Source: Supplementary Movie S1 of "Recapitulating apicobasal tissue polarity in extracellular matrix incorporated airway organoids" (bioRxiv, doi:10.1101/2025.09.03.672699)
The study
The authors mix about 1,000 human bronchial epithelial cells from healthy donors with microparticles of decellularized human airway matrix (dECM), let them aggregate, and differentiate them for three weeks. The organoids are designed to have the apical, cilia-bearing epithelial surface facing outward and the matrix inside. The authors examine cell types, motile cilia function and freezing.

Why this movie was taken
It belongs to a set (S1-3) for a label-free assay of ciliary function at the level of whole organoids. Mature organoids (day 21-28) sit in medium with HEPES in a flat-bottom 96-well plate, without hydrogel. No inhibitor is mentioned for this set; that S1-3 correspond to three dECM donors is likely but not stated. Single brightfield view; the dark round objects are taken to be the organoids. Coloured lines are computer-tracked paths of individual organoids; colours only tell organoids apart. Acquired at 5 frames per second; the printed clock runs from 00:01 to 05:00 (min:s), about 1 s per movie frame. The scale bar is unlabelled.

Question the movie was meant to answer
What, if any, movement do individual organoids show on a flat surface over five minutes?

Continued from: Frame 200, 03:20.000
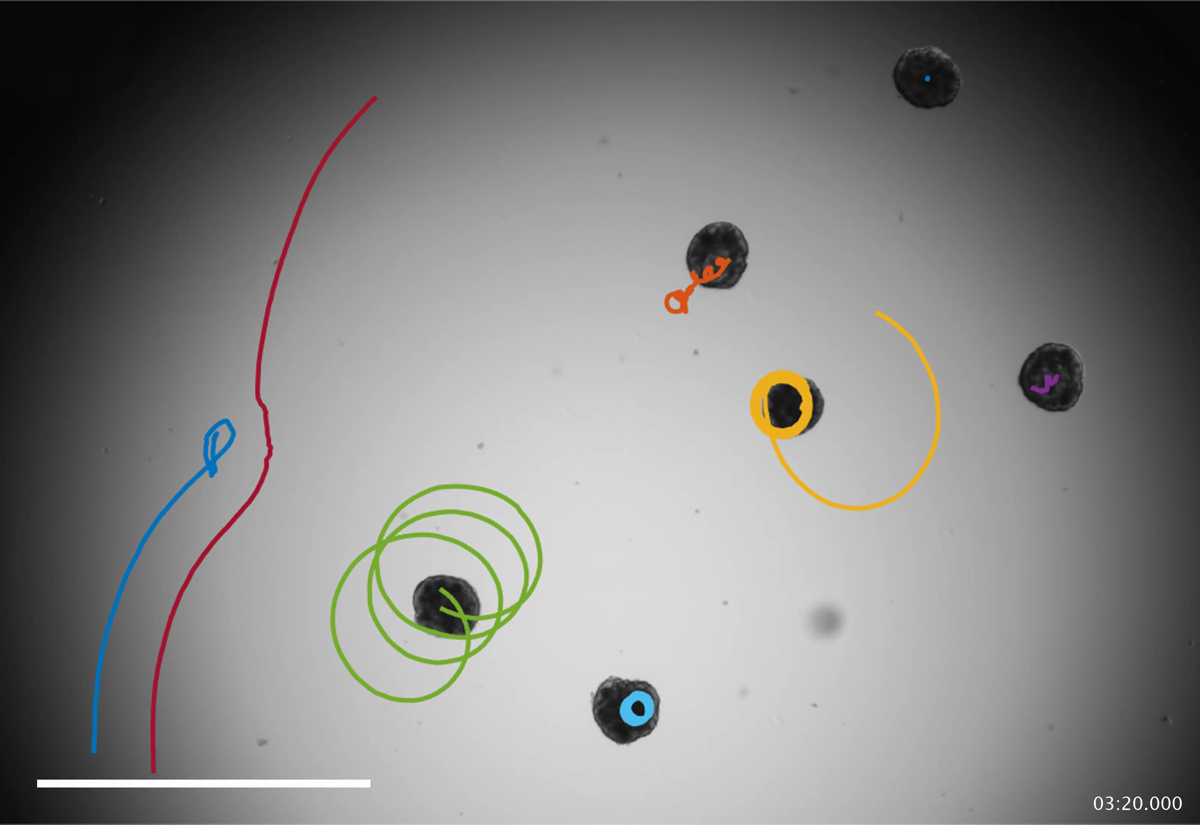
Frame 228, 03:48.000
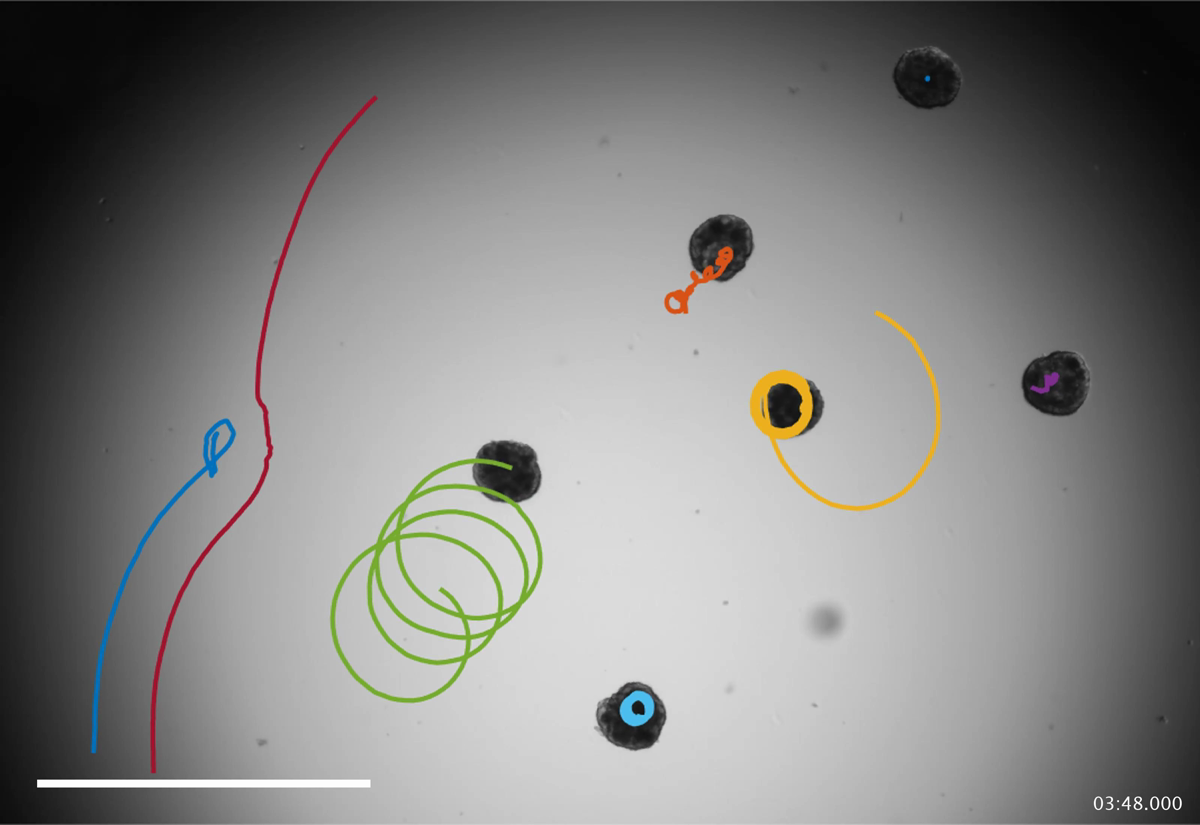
The organoids still moving keep their own rhythms, so cilia-driven output persists after nearly four minutes. The lower-left one covers another clockwise half-loop at almost even speed, and this loop's far edge lies roughly half a diameter beyond the last. Steady thrust that turns with the body should average out over each circuit, so repeated displacement the same way supports a bias from outside it, perhaps flow or an uneven floor, unless its thrust varies within each turn.

The tuft-bearing organoid completes about seven-eighths of an orbit in 28 seconds, so its circuit now takes about 32 seconds, slightly longer than at the start. The central organoid almost closes a small counterclockwise loop in similar time, ending slightly displaced, so its torque remains while its drift slows. The near-still one creeps about a tenth of a diameter but turns counterclockwise by about 105°. It is a slow spinner, and so small a shift may be part of its own loop, not a reading of any current.

The stalled organoid shows neither travel nor visible turning. Cancellation would require push and torque to vanish together, so adhesion or a tether is likelier, though weakened beating remains possible. The upper-right one is unchanged.

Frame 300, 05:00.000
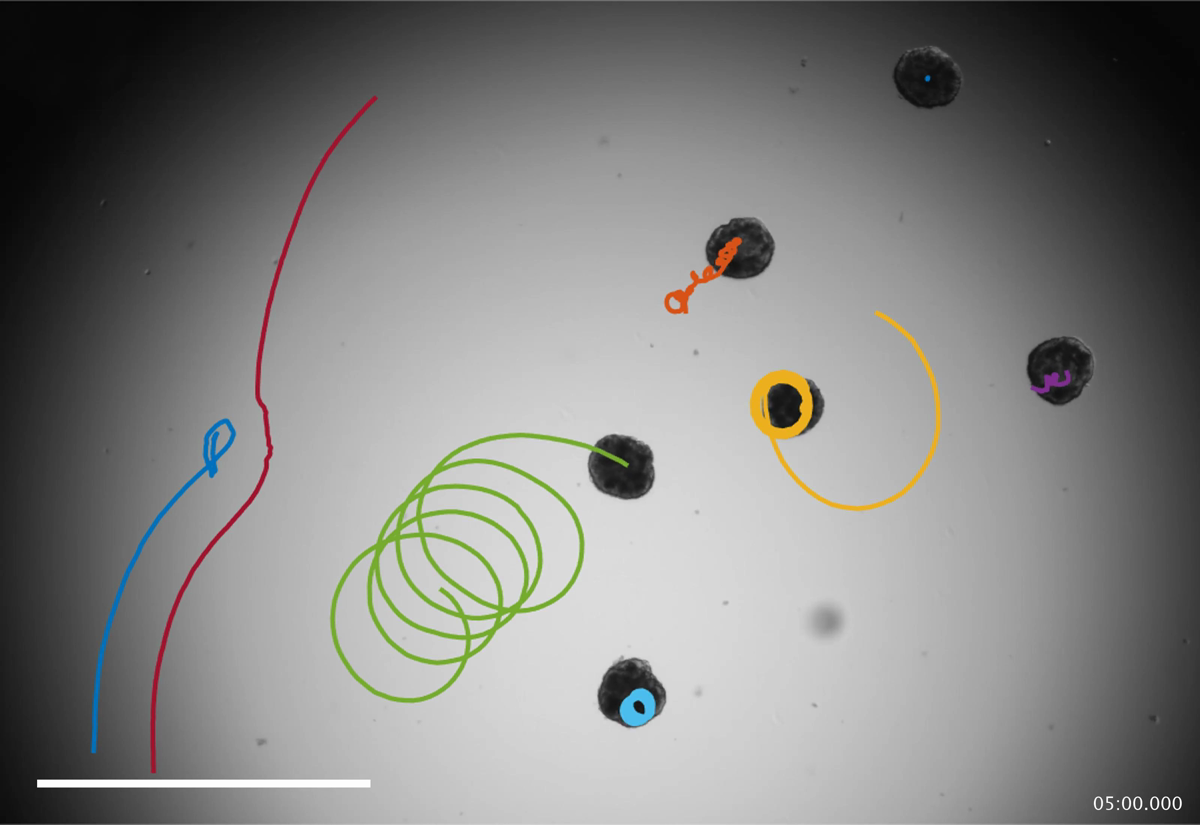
The surviving spinners still beat steadily as recording ends, so ciliary output lasts the full five minutes. The tuft-bearing organoid makes just over two clockwise circuits at about 33 seconds each, around an almost fixed centre. The central one completes just over two counterclockwise turns at about 31 seconds each, its net position shifting roughly a third of a diameter. The lower-left organoid finishes another clockwise loop in about a minute, then follows a flatter arc at nearly even speed, so its torque has probably weakened relative to its push.

These last two turn in opposite senses yet drift broadly the same way, which favours an outside bias over handedness. The near-still organoid, which turns by about half a revolution more, also creeps broadly that way. The tuft-bearing organoid's nearly fixed orbit still argues against a uniform current.

The stalled organoid never restarts. The upper-right one has neither travelled nor turned in five minutes, so if its cilia beat, their torque as well as their push must be balanced or resisted. Immobility alone cannot separate adhesion, cancelling forces and absent beating; cilia imaging or an inhibitor would.

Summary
Multiciliated cells facing outward probably propel these airway organoids: beating cilia push on the medium, and the reaction moves the unanchored body. By 00:09 five of eight organoids were travelling on individual courses, one turned almost in place and two rested. Bodies and tracks turned together, in opposite senses in different organoids, which suggests off-centre thrust fixed to each body. The tuft-bearing organoid completed about nine clockwise circuits, and the lower-left one made drifting clockwise loops of about a minute each. The central organoid spun counterclockwise throughout, nearly ten turns, its small loops drifting by about a diameter in all. The near-still one turned more than two and a half times while creeping half a diameter. The fastest organoid swept a wide arc, switched just after 00:34 to a ring retraced every 17 seconds or so, then stopped by about 02:10. The left resting organoid began to move at about 00:57, before the upper-left glider touched it near 01:11; from about 01:24 they turned as one body, then swam off together, leaving the field by about 03:15. The upper-right organoid neither travelled nor turned.

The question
Individual organoids show gliding, wide or tight circling in either direction, spinning nearly in place, paired travel or no movement, and they can switch between these. The movie answers this descriptive question clearly: the start and 00:17 show independent courses, 01:35 the tightened loops and the contact, 02:17 the stall, 03:20 the pair's exit, and 05:00 continued looping alongside motionless organoids. It answers the cause only partly. Different headings and handedness with coupled body rotation favour cilia over bulk flow, but the cilia are unresolved and no inhibitor is mentioned. Other work supports the link: similar human airway spheroids mostly travel in looping spirals on flat plates, and ones built from cells with immotile cilia move little (PMC12467051). Eight organoids in one field, with an unlabelled scale bar, give neither population rates nor absolute speeds.

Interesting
1. Meeting another organoid set a resting one moving, starting before contact, and the pair later travelled almost as fast as the glider had alone. Both bodies then rotated with the line joining them, so a mucus or cell bridge is likelier than flow-mediated attraction. The joint travel is certain, the link inferred. A sister movie shows another two organoids meeting and travelling on side by side. Test with mucolytics, flow-tracking beads, and pairs in which one partner's cilia are blocked.

2. The fastest organoid changed from a wide arc to a tight ring within about two seconds, kept the ring's centre fixed for five loops, then stopped with a small backward turn, all without visible contact. A mucus strand or adhesion to the floor would explain pivot, stop and recoil together; elastic mucus strands do make carried particles recoil in the airways of cystic fibrosis pigs (PMC9060506). Tilting remains an alternative. The switch is clear, the mechanism a guess. Test with mucolytics, side-view imaging and non-adhesive plates.

3. The tuft-bearing organoid's period lengthened from about 29-30 to 32 seconds after the first minute, then held, perhaps through cooling or changed floor drag. Its orbit shifts by a little over a tenth of a diameter, broadly in the direction that the lower-left, central and near-still organoids drift, so a weak, uneven external bias is plausible. In a sister movie, however, loops within one field drift in different directions, so unsteady thrust or wobble within each organoid could also contribute. The slowing is fairly certain, the causes uncertain. Test with temperature control, plate rotation and passive beads.

